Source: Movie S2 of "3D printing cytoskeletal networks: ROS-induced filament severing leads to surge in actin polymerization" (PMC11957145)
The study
The authors work in vitro, without cells, with purified rabbit skeletal muscle actin, part of it fluorescently labelled. They expose chosen regions to microscope light and ask how exciting the fluorophores, which can produce reactive oxygen species, affects actin networks.

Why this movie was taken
It is a close-up time lapse of actin during exposure at high light intensity. Green is fluorescently labelled actin; the exact dye and actin concentration are not stated for this movie. The paper says its experiments include a macromolecular crowder (typically methyl cellulose) that induces actin bundling. Single panel, confocal fluorescence. The printed clock runs from 0 to 66 s over 34 frames, so about 2 s per frame. Scale bar 5 µm. The paper does not say what the bright round spots are.

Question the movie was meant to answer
What happens to actin filaments, in shape, length and brightness, while they are exposed to strong light?

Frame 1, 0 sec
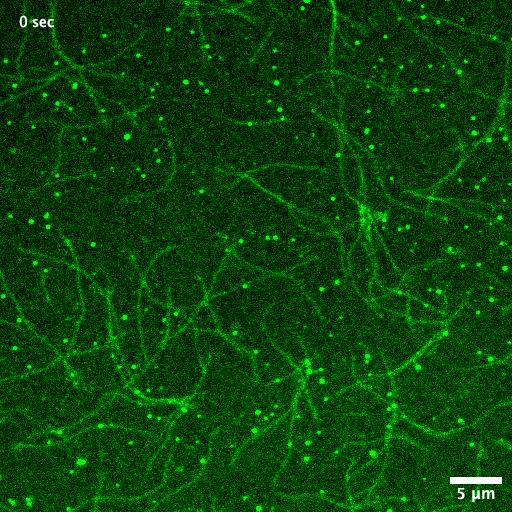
Purified muscle actin has assembled here into filaments, two-stranded helical polymers of ATP-binding monomers that normally exchange subunits slowly at their ends. No myosin, crosslinker or severing protein is mentioned, so shape should depend mainly on filament stiffness, thermal motion and the crowder. Methyl cellulose is not known to bind actin specifically, yet it bundles filaments above about 0.2%, well below the level expected from depletion alone, so other interactions or kinetic trapping may add to the attraction (PMC2443286).

At clock 0 the network is sparse but intact. Continuous strands run about 5 to 20 µm in gentle arcs, as expected for a polymer with a persistence length known to be around 10 µm or more. Strands merge side by side and splay apart again at several nodes, and the brighter stretches are probably bundles, while the faintest may be single filaments or very thin bundles. The diffuse haze between them may include unpolymerised labelled actin, along with out-of-focus filaments and detector noise. Compact round spots lie both on strands and away from them; they could be actin aggregates, but their identity is unknown.

The imaging light is also the perturbation: excited dyes can generate reactive oxygen species that may oxidise actin. If this damages the polymer, strands could break, shorten or change stiffness, whereas bleaching alone would dim them while leaving their shape and length unchanged.

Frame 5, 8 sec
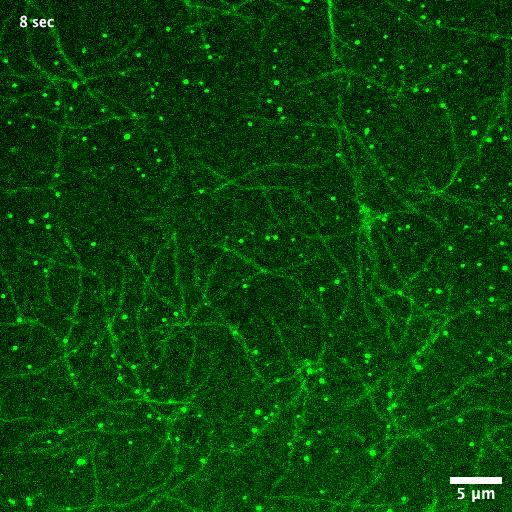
The actin strands are writhing and sliding past one another, while the network as a whole stays filamentous. With no motor mentioned, thermal motion is the likeliest driver, perhaps helped by slow flow. Many strands shift by a micrometre or more within 2 s, yet long, gently curved ones persist, so there is no clear sign of general shortening or stiffness loss.

Some side-by-side associations loosen. The thick straight bundle in the lower right stays compact until 4 s, separates into two strands by 6 s, and is frayed and less continuous by 8 s. Depletion attraction creates no fixed bonds, so thermal unzipping could do this; early light damage is possible but unproven. Strands that vanish may have left focus rather than broken.

The round spots barely move while strands sweep away from them, so most are probably stuck to the surface; their earlier position "on strands" was often just overlap. The two dense clusters also hold position, perhaps anchoring the strands that radiate from them.

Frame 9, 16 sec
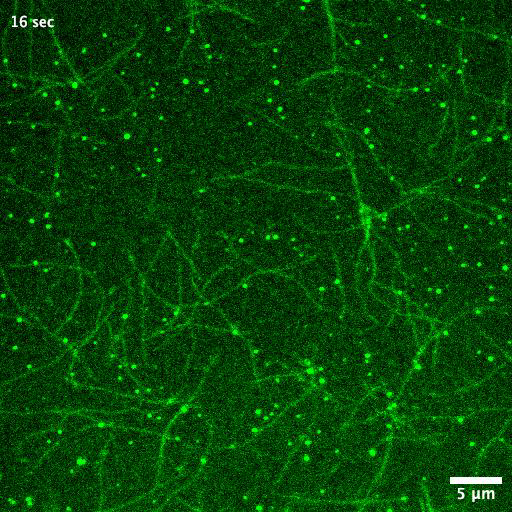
The actin network is still exchanging partners rather than breaking down: strands meet, run together for a few seconds and part again, as expected of thermally driven filaments held together without crosslinkers. In the lower left, a short straight bundle joins a longer strand into a smooth arc by 12 s. By 16 s the association has changed, and another strand curves continuously through the neighbouring bright spot. In the lower right, where strands looked frayed at 8 s, a nearly continuous one runs again at 16 s, which favours reversible unzipping or focus drift over early breakage there.

Some spots now look like real tethers. The strand at that lower-left spot keeps meeting it while its free portion swings, so not every contact is mere overlap. The upper dense cluster also keeps its strands, whereas the lower one shows fewer at 16 s, perhaps because they detached or left focus.

Strands over 10 µm long persist, and their total traceable length is still within about 5% of the start. Their brightest stretches, however, have already dimmed by about a tenth while the haze has not. Bundles shedding partners would dim strands in this way without shortening them, though early light damage cannot be excluded.

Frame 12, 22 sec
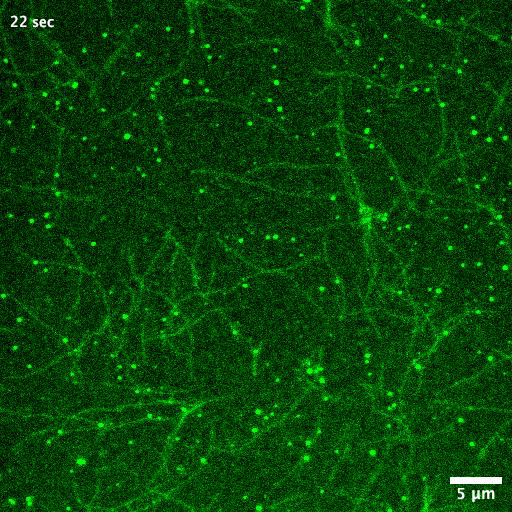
The actin strands are coming off several contact points, so the network looks looser, though it is still made of long filaments. In the lower right, the bundle that ran past a group of bright spots moves off them by 20 s, and its lower half is faint and spread out by 22 s. Its upper part still runs through two other spots. The upper dense cluster loses its right-hand arm by 18 s, and the upper-left node loses most of its radiating strands between 20 and 22 s.

The spots stay sharp and bright, so focal drift, which I suggested earlier, is less likely; strands probably unbind and swing out of the plane. In the lower left, one strand's free end swings sideways while its body stays at a spot, supporting tethering there.

The strand reaching the lower cluster from the left now ends as a short stub. It could have been severed, but detachment fits as well. Long strands elsewhere argue against widespread breakage so far.

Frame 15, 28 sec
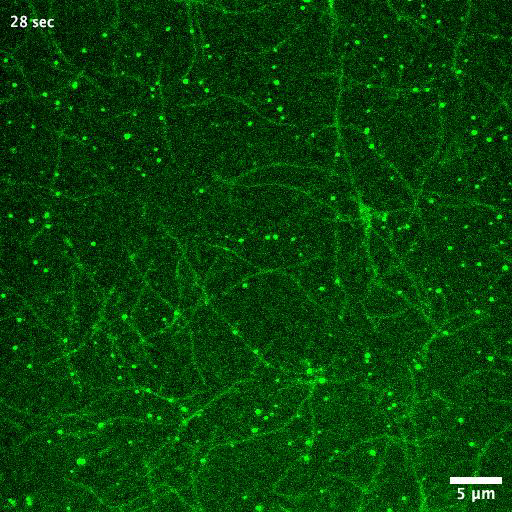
The lower cluster is regaining strands it seemed to have lost, which points to reversible detachment rather than cutting. From 24 s the short stub to its left rejoins a longer strand through two fixed spots, and by 26–28 s that strand reaches almost to the cluster. My suggestion that it might have been severed now looks unlikely; its missing parts had probably swung out of focus. By 28 s other strands meet the cluster from the side and from below.

Elsewhere bundles keep opening. The thick lower-left bundle separates into thinner strands by 28 s, and two strands near the centre diverge into separate arcs from a shared left end. That end draws back by about 2 µm, which could be sliding, tilting or real shortening.

Some strands bend tightly near spots, notably in the lower right, and pinning of a moving filament could explain this. Across the field, the clearly traced strands are no more bent than at the start, so general softening is not supported so far. Long strands persist, but their total traceable length is now about a tenth below the start and their brightest stretches have dimmed by about 15%, so a gradual thinning of the whole network is under way.

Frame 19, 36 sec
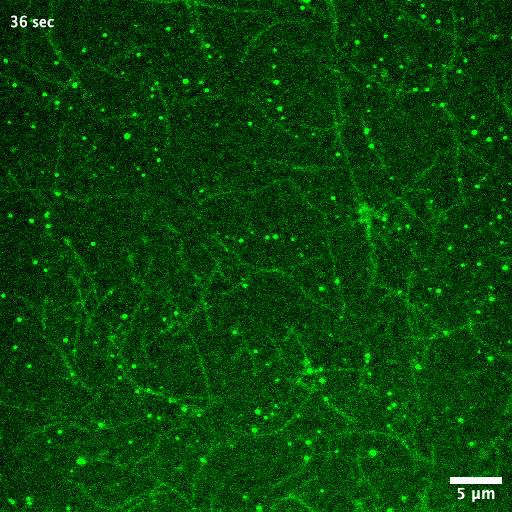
The actin network is now being seen in shorter, fainter pieces, a possible sign of fragmentation, though detachment still explains much of it. By 36 s the traceable strand length is about a fifth below the start. The strand that had regained the lower cluster through two fixed spots is gone by 30 s, and later only a short length hangs from one of those spots. The cluster is not stripped, however. A curved strand of about 15 µm runs from it past a bright spot toward the lower left until 34 s and is still faintly followed at 36 s. Arms only a few micrometres long also come and go: one swings to the right from 32 s and another points up and to the left by 36 s. The upper cluster loses its long lower-right strands, and the thick bundles in the lower left and lower right fade or disperse. Cutting, unzipping into thinner strands and swinging out of focus could all do this.

The spots stay bright relative to the strands, so focus loss or uniform bleaching is a poor explanation. Against general collapse, the strand running up from the upper cluster is still about 20 µm long. The central strand's left end, whose retreat I thought might be shortening, returned outward by 30 s, favouring sliding or tilting.

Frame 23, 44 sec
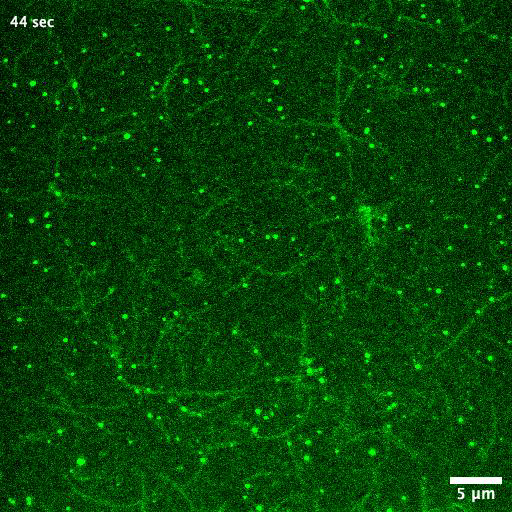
The network keeps losing long spans, with traceable strand length about a third below the start by 44 s, though some long-range connections still re-form. The roughly 20 µm strand above the upper cluster, my earlier evidence against collapse, loses its distal continuation by 38–40 s. By 44 s it has a visible gap next to the cluster and bends at a node where several strands cross. The cluster is now a compact mass with a short downward arm. Breakage, unbinding or out-of-plane bending could each produce that gap.

Small fuzzy clumps also appear at 44 s, one beside a spot near the left edge and another left of centre. They may be locally coiled or aggregated actin, but a filament viewed end-on could look similar. Traced strands look slightly more bent than at the start, but faintness alone roughens a trace this much, so softening is not shown.

Against simple fragmentation, a smooth strand nearly 20 µm long re-forms left of the lower cluster by 42–44 s and nearly reaches it. On the right, another strand slips off one spot and straightens, showing that local release of tension or tethers also reshapes filaments. Two new bright spots appear, near the bottom at 42 s and in the upper left at 44 s. Each arrives at full brightness within one 2 s step, so they probably landed as finished particles.

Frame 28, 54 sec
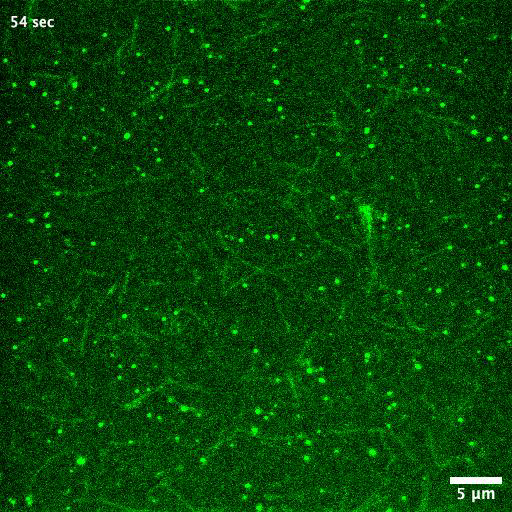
The actin network loses many of its remaining long connections, and traceable strand length falls to a little over half of the starting value by 54 s. The strand that had re-formed left of the lower cluster splits into two paths at 46 s, is shorter and patchy by 48–50 s, and has left only a thick piece of about 5 µm near its former attachment spots at 54 s. The strand above the upper cluster persists in part until 48 s, and its node then fades to short traces. Much of the remaining actin is now in faint pieces a few micrometres long.

Oxidative weakening followed by severing would fit this, but no single cut is resolved; unbundling and escape from the focal plane could contribute.

Loss is not universal. From 50 to 54 s a nearly continuous path of about 20 µm crosses below the lower cluster, running through several bright spots; it may be one long filament or several joined end to side. The upper cluster's downward arm lengthens unevenly to about 7 µm, perhaps by straightening or capturing a strand. The clump beside the left-edge spot gives way by 46 s to a strand of about 10 µm through that spot, so it was probably a transient coil or end-on view rather than a stable aggregate.

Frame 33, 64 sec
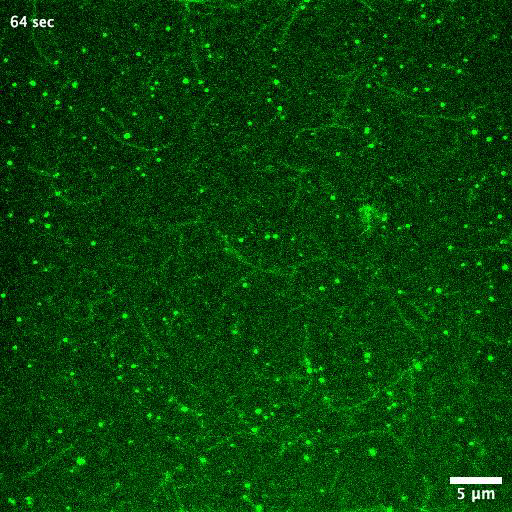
The actin network is sparse but no longer changing as fast, and some strands still exceed 10 µm, so wholesale fragmentation has not happened. The long path below the lower cluster stays nearly continuous, at about 20 µm, until 60 s and is patchier afterwards. The node above the upper cluster, which had faded, shows crossing strands again at 56–58 s, so at least part of its loss was reversible.

The upper cluster's downward arm opens a gap next to the cluster at 56 s, while its far part remains visible and at 58 s points to a fixed spot. By 60–64 s only a stub, a fuzzy mass and faint traces of the far part remain. Loss from the free end would not leave the far part behind, so an out-of-plane dip, unbinding or a cut fits better. The thick lower-left piece also disperses by 58 s.

In the lower right, by contrast, a strand lies along a bright spot from 56 s, runs almost straight through it for about 12 µm at 60–62 s, and then bows into an arc by 64 s while still meeting the spot. In the upper left, a strand straight at 58–60 s also curves past a spot by 64 s. Softening could contribute, but thermal bending of tethered strands suffices.

Bundles and connections are clearly lost, whereas cutting remains unproven.

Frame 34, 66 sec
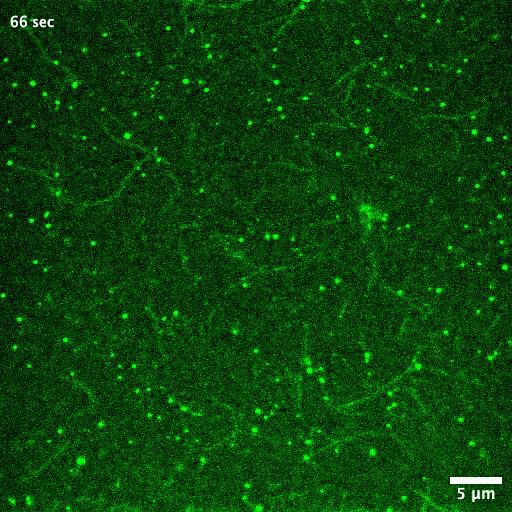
The actin network ends the movie sparse and faint, with about half its initial traceable strand length, but it can still reconnect. In the upper left, a strand of roughly 10 µm now bends from the spots where another strand already passed, down toward the left edge, most likely by swinging into focus against a tether. Below the upper cluster, a patchy strand lies where the lost arm had been, reaching about 7 µm away and filling part of its gap. If it is the same arm, tilting out of the plane or unbinding explains the gap better than a cut.

In the lower right, the arc attached to the bright spot flattens again within 2 s, so its bend was not a permanent kink. The central curved strand gives way to a differently oriented one and short pieces.

Over 66 s, the actin has lost bundles, long connections and visible strand signal, while measurable spots have dimmed by only about a tenth. Light-induced damage, probably oxidative, could explain this, but no cut is resolved, and without a low-light comparison the cause remains unproven here.

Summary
Purified actin forms semiflexible filaments that the crowder gathers into bundles without known crosslinkers, so strands can merge, slide and part. At 0 s these form a connected network of gently curved strands up to about 20 µm long, some joined at two dense clusters. Through 16 s strands writhe, probably thermally, and exchange partners; their total length barely changes, but their brightest stretches already dim, as expected if bundles open first. From about 18 to 28 s bundles open further and strands leave contact points, though several return. Traceable strand length then falls steadily: about 10% below the start at 28 s, 20% at 36 s, a third at 44 s and nearly half at 54 s, with a similar level at 66 s. Long connections fail more often than they re-form, yet a path of about 20 µm through several spots lasts from 50 to 60 s, and strands of about 10 µm still swing into view at 66 s. Most spots stay fixed and seem to act as tethers. Excited dye may oxidise and weaken actin, but unbundling and escape from the focal plane probably contribute to the loss.

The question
The movie answers this partly. Under strong light, the actin strands become fewer, shorter in visible length and fainter, gradually and without a sudden onset. Part of the apparent shortening comes from dimming, because faint strands are traced only in pieces; but a few strands stay fairly bright while others vanish, which uniform dimming would not produce. Shape does not clearly change: typical bending is the same at 28 s as at 0 s, and the later rise is no more than faintness alone would give. No single cut is resolved, so severing, depolymerisation, unbundling and leaving focus remain possible. Actin oxidised by the enzyme MICAL can lose up to 84 subunits per second (PMC5736627), roughly 0.2 µm per second, so end loss could matter within a minute if light-driven oxidation acted similarly, which is not shown here. The persistent spots and haze argue against focus loss or uniform bleaching alone, but without a matched low-light control light cannot be proven as the cause.

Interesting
1. New spots appear: bright ones arrive at 42 s near the bottom, at 44 and 48 s near the left edge and at 62 s at the right edge, each at full brightness within one 2 s step. This favours particles landing over aggregates growing in place. Similar spots are present in another movie of the study before any filaments are visible, so such spots need not be breakdown products. I am confident they arrive, unsure what they are. Counting arrivals with and without light would help.

2. The upper cluster survives as a compact, fuzzy mass while its arms are lost. Its signal rises by about a fifth around 48 s but ends where it began, so retracted arms do not build it up lastingly. It may be densely entangled or aggregated actin. My confidence is low; imaging in three dimensions would test this.

3. The haze holds a constant brightness while its graininess grows by more than a tenth, as if the movie had been rescaled to offset bleaching. Absolute brightness therefore cannot be trusted, but comparisons within a frame can: unsaturated spots dim by only about a tenth against the haze, while much of the strand signal disappears. Strands are probably losing polymer or thinning, not only bleaching. My confidence is moderate. Raw recordings, plus a second, non-excited actin label checked after exposure, would separate bleaching from actin loss.

